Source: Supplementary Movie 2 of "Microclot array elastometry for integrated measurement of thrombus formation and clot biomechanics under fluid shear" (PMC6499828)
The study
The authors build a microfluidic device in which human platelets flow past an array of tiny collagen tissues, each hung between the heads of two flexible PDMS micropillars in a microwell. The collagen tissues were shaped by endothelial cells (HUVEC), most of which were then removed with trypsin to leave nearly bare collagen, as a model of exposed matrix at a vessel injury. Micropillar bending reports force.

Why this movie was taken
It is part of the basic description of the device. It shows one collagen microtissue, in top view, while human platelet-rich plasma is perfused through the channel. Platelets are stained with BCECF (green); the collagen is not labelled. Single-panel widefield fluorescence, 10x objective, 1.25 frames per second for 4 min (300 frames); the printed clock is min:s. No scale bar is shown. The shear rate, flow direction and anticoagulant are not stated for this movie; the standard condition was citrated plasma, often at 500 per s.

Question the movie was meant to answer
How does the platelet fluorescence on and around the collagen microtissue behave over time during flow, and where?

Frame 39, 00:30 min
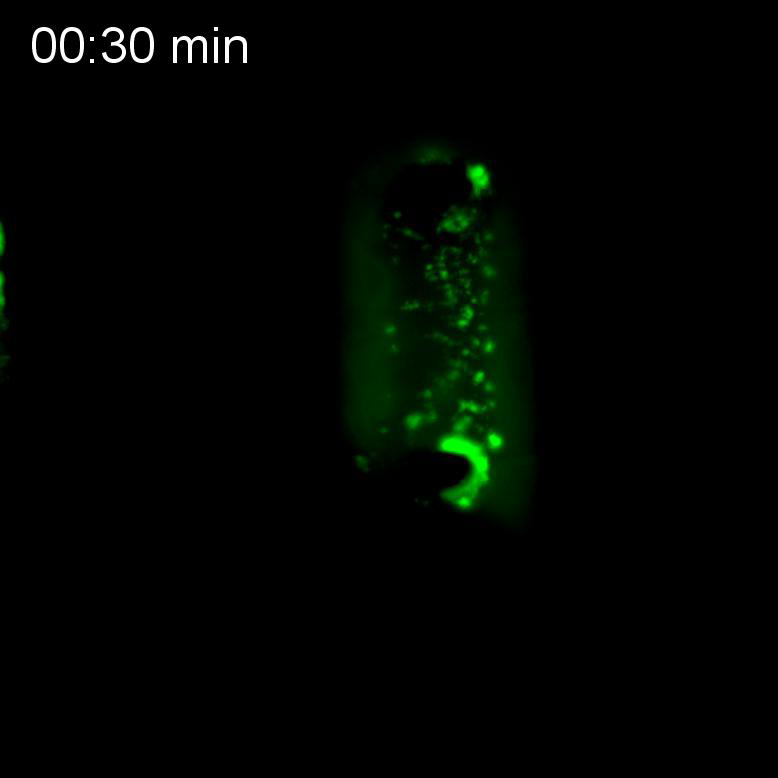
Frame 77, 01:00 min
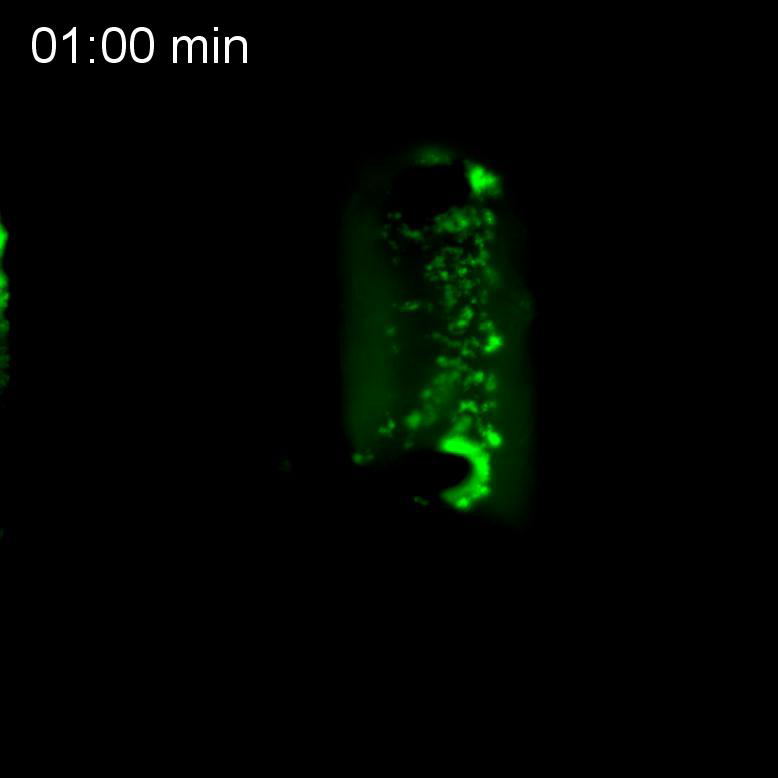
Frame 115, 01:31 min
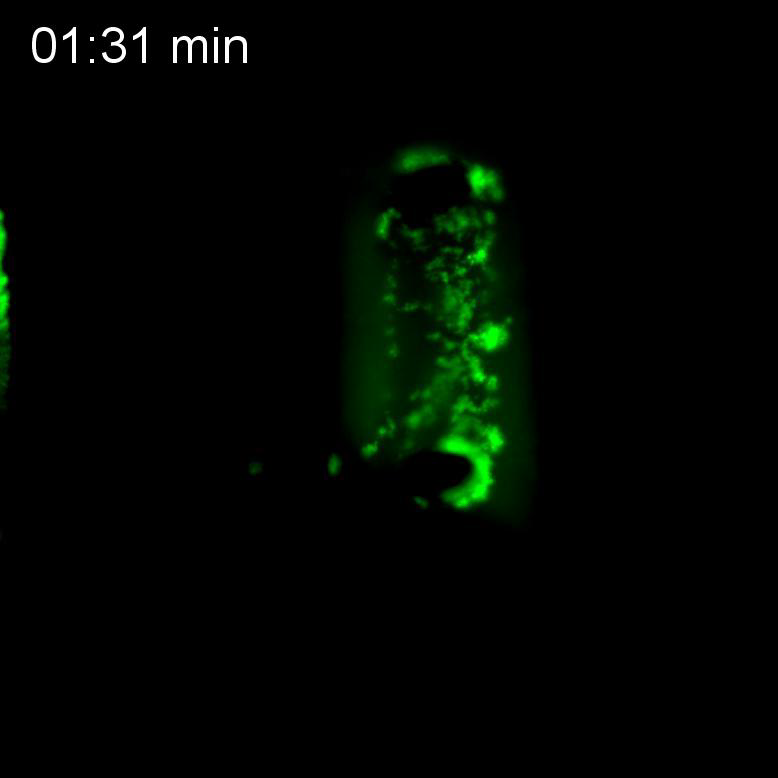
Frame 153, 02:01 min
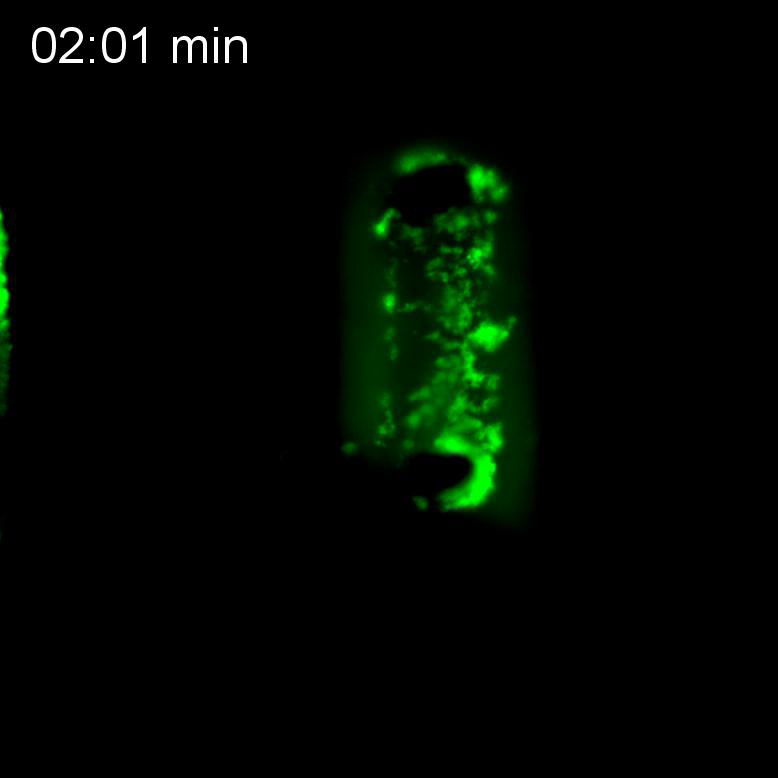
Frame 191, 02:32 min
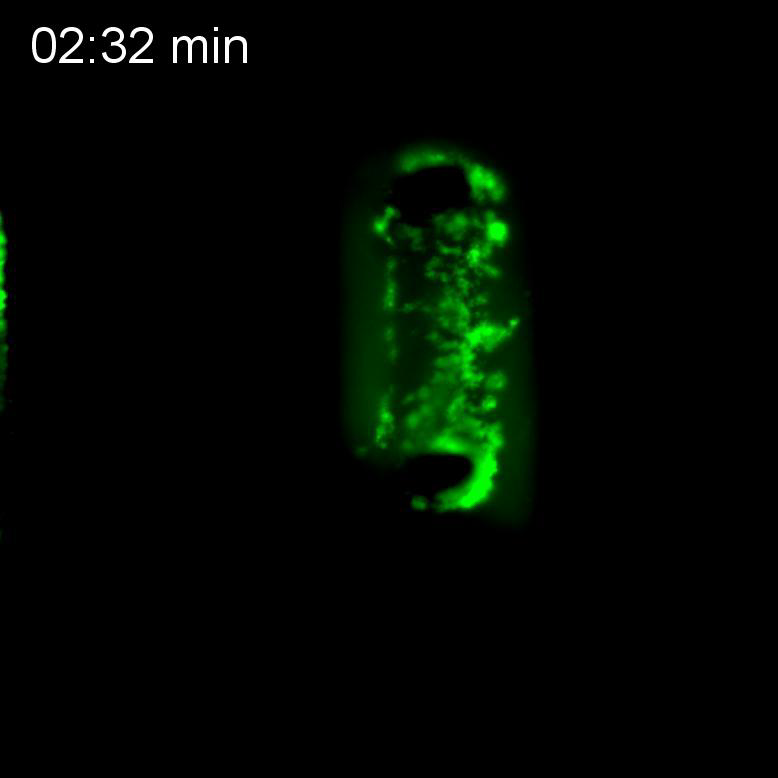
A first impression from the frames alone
Two shed clumps creep outward together, slow down, then leave at once, as if on one invisible stretching strand. Seen: a faint outer clump is beyond the corner by 1:00 and a brighter one joins behind it by about 1:14. From then both move outward by similar small steps, keep nearly the same spacing, slow almost to rest by 1:31-1:35, and vanish within about a second with the corner piece at 1:40. Two clumps sliding freely or adhering separately would not be expected to share a decelerating path. Inference: they sit on one unlabelled strand (VWF, fibrin(ogen), a pulled platelet membrane tether or a loose collagen fibril) that creeps like a viscoelastic thread under drag and then fails. The strand would reach a sizeable fraction of the tissue span, which is long for a single platelet tether. In other work, VWF strings and platelet tethers bear load under flow.

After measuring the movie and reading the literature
Two platelet clumps creep together, then shed together
In one movie, two clumps of blood platelets beyond the downstream corner of a tiny collagen tissue crept outward with an almost unchanged gap and then left within a second of each other, as if joined by a thread that this camera setting cannot show.

No test that would prove a strand could be run: there is no label, the background is clipped to zero, and the other two movies show no platelets under flow. What follows concerns one ADP-treated tissue and two episodes.

In the first, a piece outside the downstream corner disappears at about frame 72 and a faint clump appears some 60 px further out by frame 76; that they are the same is inferred. A brighter clump grows out behind it. Both edge outward and slow nearly to rest. In frames 93-125 each moves 16-17 px, yet their distance is 73.5 px with SD 0.63 px, close to the 0.41 px scatter of a stationary blob. By frame 127 both clumps and the corner piece are gone. The first reader saw this correctly, except that spacing grows from 62 to 74 px before frame 85.

The second episode (frames 132-161) repeats the creep and near-joint loss, one frame apart, but not the fixed spacing, which shrinks from about 59 to 54.5 px; its outer object is near the clipping level. So fixed spacing is 1 of 2.

I put a mechanical link in episode 1 at 0.65. Its best outside support is a still: SI Fig 8A shows lines bearing separate fluorescent beads trailing from near both pillars of another tissue, unremarked in its caption. Its best opposition is SI Fig 21, where ADP leaves clumps on the channel floor and clots overhanging the well, so separate attachment to PDMS remains possible. Velocity fluctuations of the pair correlate, but equally with a protrusion on the opposite face, so they do not prove a link. A lag test favours zero lag only weakly.

If there was a strand, it did not stretch evenly. From frame 85 the outer gap is fixed and lengthening is near the corner, where a visible platelet bridge thins. Loss coincides with new fluorescence reaching the corner; a hit or flow change may have ended it, so creep failure is not shown. Material and cause are untested.

The paper uses the movie only for rising fluorescence. The nearest paper opened, a review, describes VWF fibres over 100 um carrying platelets at much higher shear; bacterial streamers that creep and snap are a mechanical parallel. What is left as new is the time course of a single two-clump train: modest interest.

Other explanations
1. Clumps attached separately to PDMS or the well rim and creeping under common flow (0.20). For: SI Fig 21 (ADP) shows many clumps lying on the channel floor between wells and clots overhanging a rim; rim position is unknown in this movie and, by my rough 1.1-1.7 um/px and nominal 500 um well width, could be near the outer clump; shared fluctuations; episode 2 spacing changes. Against: sub-pixel spacing over 16 px and loss together with a piece on the tissue.
2. Coincidence of two smooth decelerations ended by one passing embolus or flow change (0.10). For: n of 1 for fixed spacing; fitted time constants 24 and 46 s; detrended positions uncorrelated in frames 93-112 (r 0.07). Against: SD minimum at zero lag (weak).
3. Free clumps slowing in a recirculating region (0.05). Against: near x 285-281 the first object moves about 1.2 px/frame, the second about 0.3, though depth may differ.
4. Drift, codec, repeated frames: rejected.
5. One platelet membrane tether: unlikely for multi-platelet clumps roughly 80-125 um apart (estimated scale).

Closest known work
PMC6863762 (opened; review), nearest: VWF fibres over 100 um bind several platelets and form nets on thrombus, at shear above about 5,000 per s. Same: long links carrying platelets. Differs: much higher shear; passages read have no paired creep or joint loss. Left as new: the time course of one two-clump train.
PMC4997318 (opened): bacterial streamers on PDMS pillars creep and fail locally; tracked points separate. Differs: bacteria, stretching distance.
PMC4928115 (abstract only): load-bearing neutrophil tethers 2-30 um. Differs: single rolling cells.
PMC12520524 (abstract only): creep and fatigue rupture of fibrin. Differs: cyclic load, no platelets tracked.
PMC6499828 (source): beaded lines visible in SI Fig 8A, not discussed.

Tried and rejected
Evenly stretching strand: rejected for frames 85-125. Step correlation as proof of a link: dropped, not specific. Episode 2 as a full repeat: rejected, spacing shrinks. Control of episode 1 outer track against later corner fronts: SD 5.5-6.2 px but those fronts hardly travelled, so the control is uninformative. Time-averaged search for the strand: clipped to 0. Exponential versus logarithmic creep: not separable. Frame 126 as recoil or transit: undecidable. Stationary dot at (327, 330) from about frame 257 did not move and is no repeat. First crop missed the region; corrected in a check.

